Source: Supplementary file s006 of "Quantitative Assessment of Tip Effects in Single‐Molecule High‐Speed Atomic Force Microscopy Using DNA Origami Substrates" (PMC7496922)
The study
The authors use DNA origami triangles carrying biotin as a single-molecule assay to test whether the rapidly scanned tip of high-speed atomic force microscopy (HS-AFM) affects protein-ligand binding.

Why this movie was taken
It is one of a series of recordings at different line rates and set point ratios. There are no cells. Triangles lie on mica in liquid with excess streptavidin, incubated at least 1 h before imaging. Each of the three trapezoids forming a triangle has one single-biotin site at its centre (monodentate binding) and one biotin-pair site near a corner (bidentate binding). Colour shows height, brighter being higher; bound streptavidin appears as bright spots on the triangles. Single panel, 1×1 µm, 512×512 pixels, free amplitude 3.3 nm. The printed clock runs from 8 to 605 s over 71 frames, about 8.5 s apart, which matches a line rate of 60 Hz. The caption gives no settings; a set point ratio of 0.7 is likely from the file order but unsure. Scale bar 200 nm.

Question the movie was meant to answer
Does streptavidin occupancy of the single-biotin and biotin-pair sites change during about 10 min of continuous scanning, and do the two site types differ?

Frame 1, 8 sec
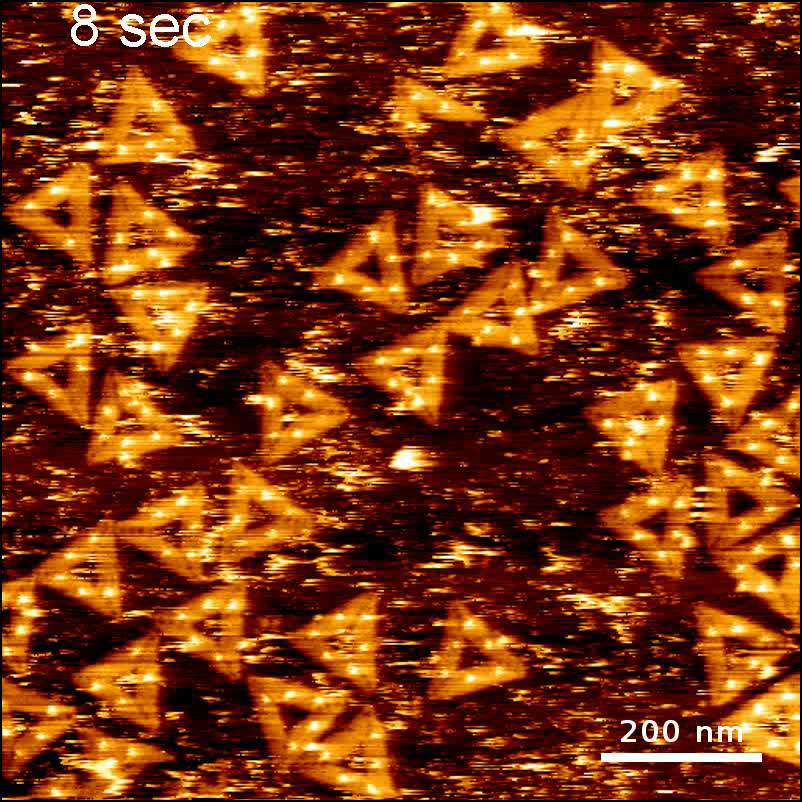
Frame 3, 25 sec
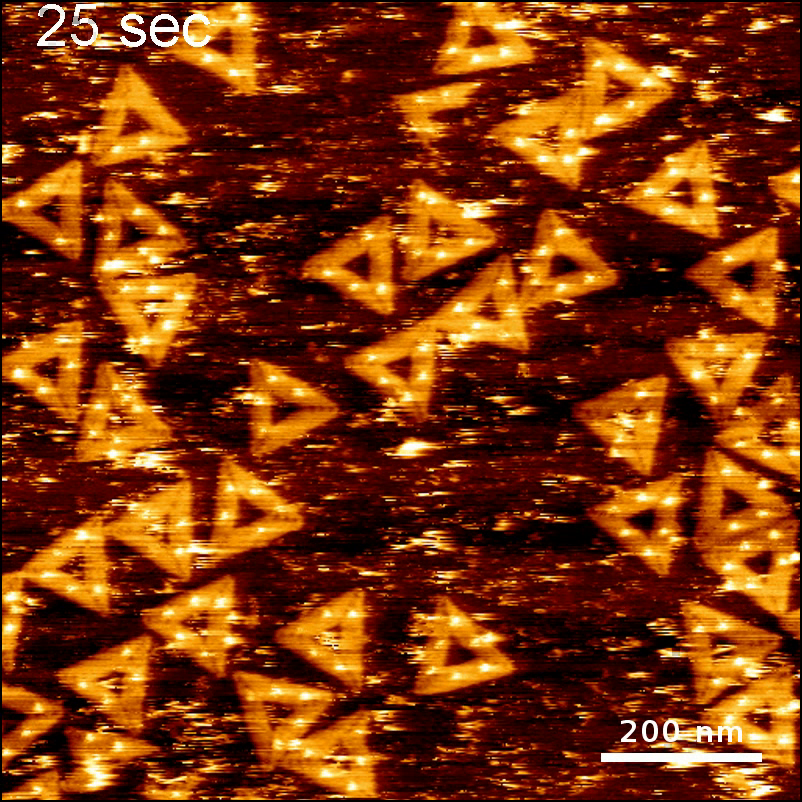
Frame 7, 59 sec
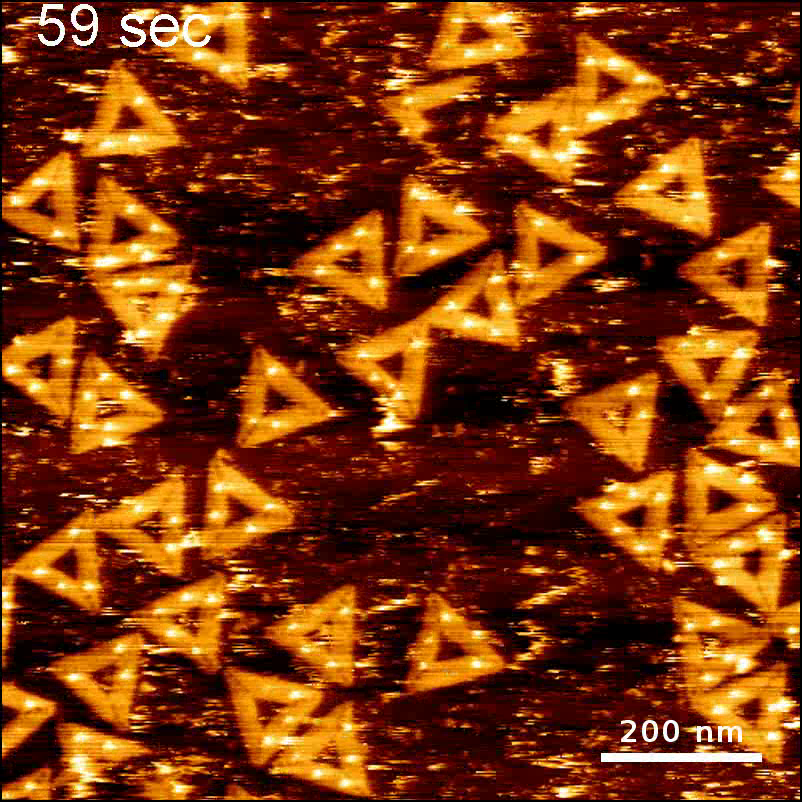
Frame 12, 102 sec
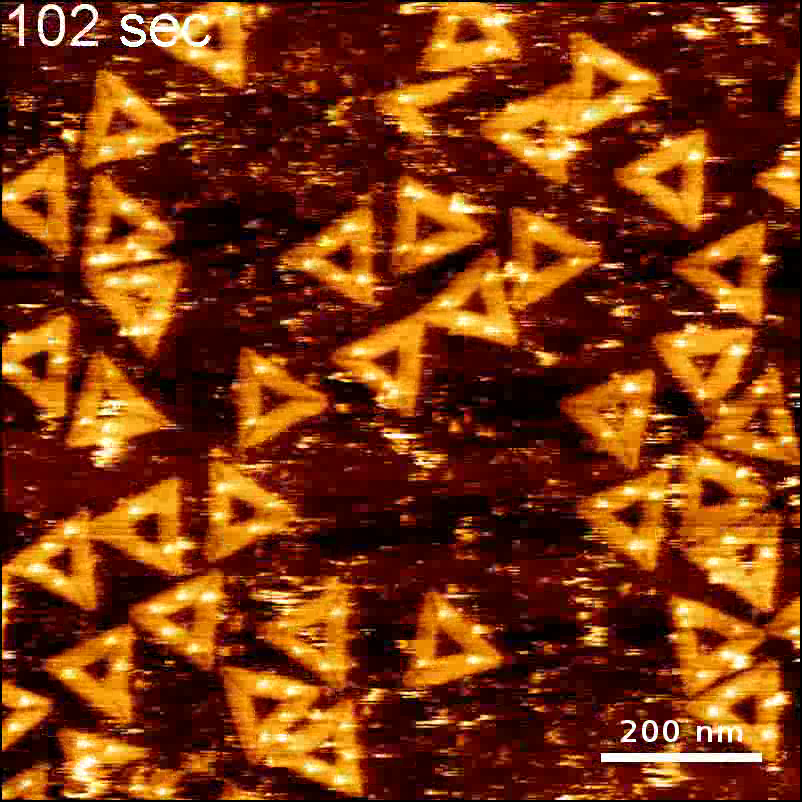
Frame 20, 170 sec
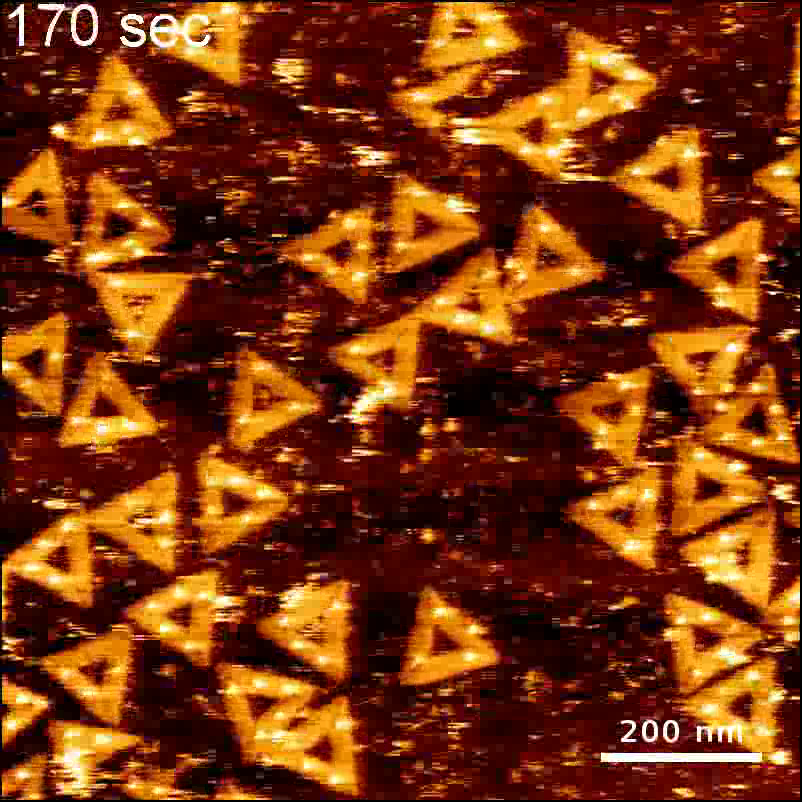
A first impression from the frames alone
Single-biotin sites lose streptavidin on one handedness of DNA triangle only. Seen: single sites on the counterclockwise set fall from about 31 of 45 to about 7 of 45 by 170 s. Mirror-set single sites start at 31 of 42 and end near 25, with spots going and returning. Both sets share the tip, buffer, streptavidin and scan history, so bond number alone cannot explain the difference. Established: a flat asymmetric origami shows opposite handedness depending on which face is up. Inference: streptavidin on the upper face is exposed to tip force, while protein on the lower face is wedged between DNA and mica, sheltered and held near its biotin. The mirror set would then be a built-in control for tip exposure.

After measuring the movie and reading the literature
Only one mirror form loses its streptavidin
DNA triangles lie on mica in two mirror-image forms; after ten minutes of fast AFM scanning only 5 of 35 initially filled single-biotin sites on one form still carried streptavidin most of the time, against 29 of 35 on the other form in the same field.

What is untested comes first: no marker shows which face is up, so the mechanism is inference.

An asymmetric flat DNA triangle can land on mica either way up and then appears in two mirror forms. I tracked 31 triangles, unrolled their arms and found the two forms cleanly: single and pair sites at +7 and -23 px in form A, at -6 and +23 px in form B. Frames 1-3 alone give the same assignment for all 31.

Both forms start alike at the single site (0.76 and 0.73 occupied). Of sites bound at the start, 5 of 35 in A and 29 of 35 in B are still mostly bound at the end. A falls to the level scored at empty mirror positions within about 200 s; pair sites decline by about 0.1 in both forms.

The difference repeats in both 50 Hz movies (p = 0.002 and 0.0006) and, with few triangles and p = 0.06, at 70 Hz. At 10 and 20 Hz the forms do not differ. It therefore goes with fast scanning and is not a fixed difference in binding. The split is not absolute: B singles decline too, clearly at 70 Hz (0.83 to 0.56), and individual triangles overlap at 50 Hz.

The proposed shelter is only partly supported. B singles come off; they differ from A mainly by coming back. Long empty runs refill in 29 of 41 cases in B and 8 of 43 in A, and the on rate differs about 16-fold against 2-fold for the off rate. B spots are as tall and narrow as A spots, and B triangles are neither raised nor less mobile. Triangles were adsorbed before streptavidin was added, so both faces were reachable. A reverse assignment stays open: A linkers reach up from below and retract once stripped, while B biotins lie on top and rebind. Loss of the biotin staple in A is another option.

The source paper pools five triangles per movie and does not mention face or handedness. Matched by eye to Fig. 4, its SR 0.7 set is four A and one B, its SR 0.8 set three A and two B. Part of the gain with set point may be mixture, though both forms also end higher at SR 0.8. Fig. 5 and the SI pictures were not viewed. I found no print report of face-dependent tip removal.

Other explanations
A) Reverse face assignment (about 0.3): in A the biotin starts underneath and reaches up through the sheet on its T4 linker; once stripped it falls back and cannot rebind. In B it is on top, is stripped, and rebinds. For: the difference in return, equal spot shapes, equal initial occupancy. Against: no direct evidence of threading.
b) Biotin or whole staple torn out in A (about 0.15, compatible with either face). For: only 8 of 43 long gaps refill. Against: those 8 do refill. Not testable here.
c) Single and pair on opposite faces, so that survival of the A pair is partly shelter. Not excluded; staples carry biotin at 5' or 3' ends. B pairs start lower than A pairs (0.76 versus 0.91), which I cannot explain.
d) Mid-arm spots in B are structure, not protein (below 0.03): about 25% of B sites start empty, many switch, and the spots mirror A.
e) Scoring, drift or selection artefact (below 0.03): first-frames classification, null positions, threshold-free bump, slow movies.

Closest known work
Nearest: PMC7496922 (source, opened in full): same movies, pooled single-site loss rising with line rate. Left as new: the split by handedness and the difference in return.
PMC11475364 (opened, keyword passages): HS-AFM of streptavidin on rectangular origami, fast unbinding and return by linker type; no comparison of faces in the passages returned.
PMC12257290 (opened, keyword passages): bidentate sites used as markers of orientation and adsorption geometry; no tip loss by face in the passages returned.
PMC12643347 (opened by keyword, only references returned; abstract seen): mirror-image landing of chiral origami on mica; no bound protein in what I saw.
Biotin tails threading through origami is a lead from memory; a check did not find it, so it is untested.

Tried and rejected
Circular classification: rejected. Threshold choice: 30-45 give the same pattern, as does bump height. Signs of wedging (raised body, lower mobility, broader spots): looked for, not found. Triangles 15, 28, 33 of the main movie and overlapping, edge or false detections elsewhere were excluded by eye. In the slow movies the null rises late (s013 0.41-0.53, s002 0.23-0.34) from background noise, so absolute late occupancies there are inflated; the averaged profiles still show both bumps in both classes. In s013 A singles do fall slightly (0.82 to 0.76, CI -0.12 to -0.02), as do B (0.88 to 0.80). Set point of each movie is known only for s017 and s005, through Fig. 4. Searches covered open literature only.

